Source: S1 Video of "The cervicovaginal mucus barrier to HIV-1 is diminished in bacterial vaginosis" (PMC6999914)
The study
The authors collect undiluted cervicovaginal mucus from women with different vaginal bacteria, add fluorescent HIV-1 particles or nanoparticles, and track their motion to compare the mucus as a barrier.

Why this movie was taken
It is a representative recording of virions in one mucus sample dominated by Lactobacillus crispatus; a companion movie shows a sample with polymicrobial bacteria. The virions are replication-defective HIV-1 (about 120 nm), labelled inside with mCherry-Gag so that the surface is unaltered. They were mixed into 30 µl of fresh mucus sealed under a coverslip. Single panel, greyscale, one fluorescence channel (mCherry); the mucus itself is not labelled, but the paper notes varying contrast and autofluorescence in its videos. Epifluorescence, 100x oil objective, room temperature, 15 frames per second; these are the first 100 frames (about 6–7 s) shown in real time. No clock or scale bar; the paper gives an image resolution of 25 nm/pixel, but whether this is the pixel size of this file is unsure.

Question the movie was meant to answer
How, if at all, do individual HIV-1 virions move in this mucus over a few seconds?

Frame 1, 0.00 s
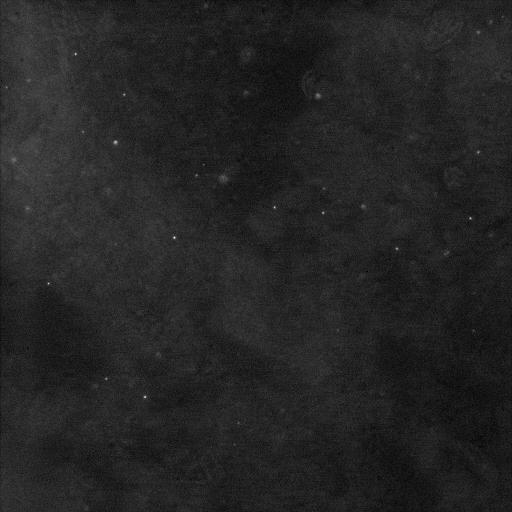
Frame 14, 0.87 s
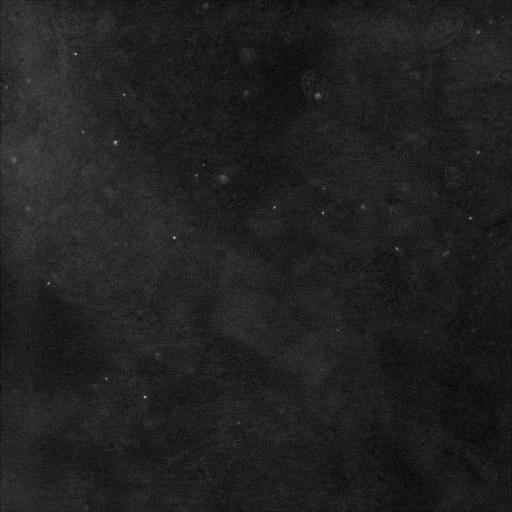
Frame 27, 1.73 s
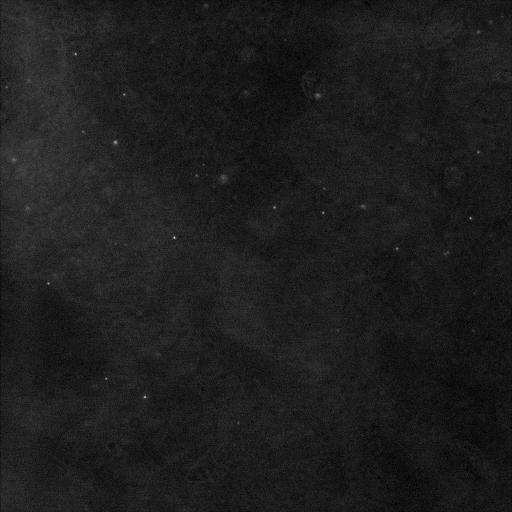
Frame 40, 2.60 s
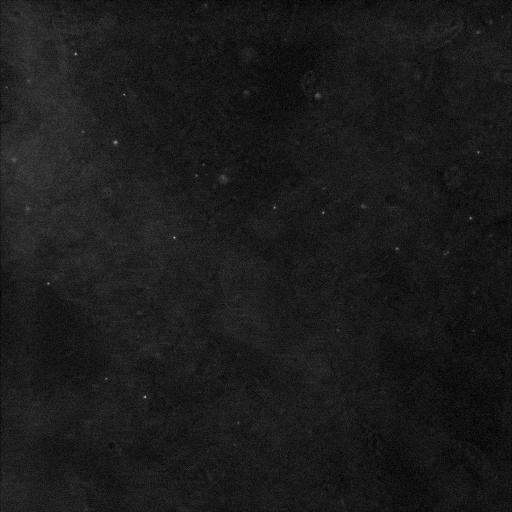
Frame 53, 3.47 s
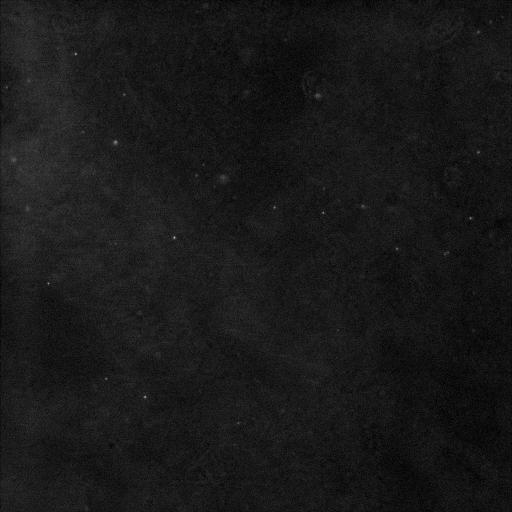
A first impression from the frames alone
Immobilisation is uniform: no mobile minority, hops, arrivals or departures. In the sampled frames every sharp virion keeps its place and its spacing to neighbours. No new point settles in and no bright one leaves. Mucus is normally heterogeneous, so a mixture of trapped, hindered and free particles would be expected if pores alone decided mobility. One behaviour in patches of different haze suggests a sample-wide cause such as adhesion, antibody cross-linking, a tight mesh throughout, or settling on the glass. The lack of arrivals also limits how many bright mobile virions the focal slab can hold. About 28 particles cannot exclude a fraction near 10%, and faint fast particles are easily missed.

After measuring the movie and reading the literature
All trackable HIV particles are stuck; already reported
In this one recording of Lactobacillus crispatus mucus, none of 30 trackable fluorescent HIV spots moved away in 6.6 s and no moving ones were found, which is the trapping that the source paper already names in the movie's legend and plots for comparable samples.

The question is whether virions in this L. crispatus mucus are uniformly still, and whether that is new.

What is missing comes first. There is no second movie of this condition, no coated bead in the same drop, and no test of antibody or depth. The cause therefore cannot be decided from the movie.

What is seen: none of 30 fitted spots leaves its place in 100 frames, with drift under 0.03 pixel. For the 13 brightest, mean square displacement is 0.014 px2 after one frame, 0.014 after 1 s and 0.017 after 4 s; estimated localisation noise is 0.010. That small excess could be confined jiggle or noise I underestimated. One linked track looked mobile but is a fixed pair. A search for moving particles found none above z=6; in the polymicrobial movie it found about 18 per frame, and 31 of 34 tracks there moved. Medium-bright injected particles were all found, but dim fast and slow ones were mostly missed. Up to 9.5% mobile virions remain possible.

No virion-bright spot arrived among nine weak candidates. Several are background texture coming into focus; one dim brightening at (341,483) stays unexplained. Two dark pockets change slowly, but no spot would be expected in so small an area.

The likeliest cause, by inference from other samples, is adhesion to the gel. In Group 1 mucus, uncoated 100 nm beads hardly move while coated ones do. With 1 um beads, coated ones range from trapped to free and uncoated ones are all trapped. That answers the first reader's reasoning: an uneven mesh and uniform sticking can coexist. A tight mesh throughout is thus less likely, and glass contact is less likely because S2 virions diffuse freely on the same kind of slide. Direct binding and antibody tethering cannot be told apart.

The result is in the source paper. The legend calls these virions trapped, Methods defines trapped as no displacement, and S1 Fig plots two samples without mobile virions beside two with them, although it does not name their bacteria. Sample means agree. The nearest other paper opened reports 1.1% mobile HIV in L. crispatus-type mucus; all-or-nothing trapping with rare switching is published for HSV with antibody. Only the 0 of 30 count for this movie is added.

Side note: a spot width of 0.8-0.9 px does not fit 25 nm per pixel in this file; about 160 nm is likelier (inference).

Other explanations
(1) Tight mesh throughout: about 5%. Against: Group 1 PS-PEG beads of 100-500 nm are mobile and quoted mean pores are about 309-340 nm. Not tested in this drop.
(2) Settling or sticking on glass: about 7%. Against: S2, made by the same stated method, shows free diffusion, and defocused spots are fixed too. But focal depth is unknown and glass adhesion could differ between samples.
(3) Most fixed puncta are autofluorescent debris: about 5%. Puncta and background bleach to similar fractions (about 0.5-0.8 and 0.57), so bleaching does not discriminate. Some debris is likely. Sensor defects are unlikely: absent at those pixels in S2, and they bleach.
(4) Other: about 3%.
Within the main explanation: direct mucin binding versus antibody cross-linking cannot be separated. PMC6764938 shows antibody can give all-or-nothing HSV immobilisation.
Compatible with any of these: a mobile minority below about 10%, or dim/fast/slow movers, missed.

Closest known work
PMC6999914 (source, opened): same movie, same result, same explanation. Nearest other, PMC10103693 (opened): mCherry-Gag HIV tracked the same way in pregnancy CVM; CST I 1.1 +/- 6.6% mobile, CST IV 34.3 +/- 23.7%; it already does the pooled mobile-fraction analysis. PMC6764938 (opened): HSV plus antibody in CVM; free and immobile classes with few switches on the 20 s scale; different virus. PMC4488843 (opened): model citing HIV in CVM with a substantial faster fraction; differs. Lai 2009 (PMC2772788) could not be opened; Nunn 2015 was not reached (IDs tried were guesses). Left as new: only a 0/30 count for this one movie; no new biology.

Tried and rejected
Sensor defects as the spots. Duplicate frames. Hop at y252 x448: fixed pair. Virion-bright arrivals: 0 of 9 candidates; a dim one at (341,483) is left open. Haze as a predictor: none. My earlier statement that most weak changes lie in the two pockets was wrong: 4 of 9 lie in or near them. First injection run gave no output and was rerun smaller.

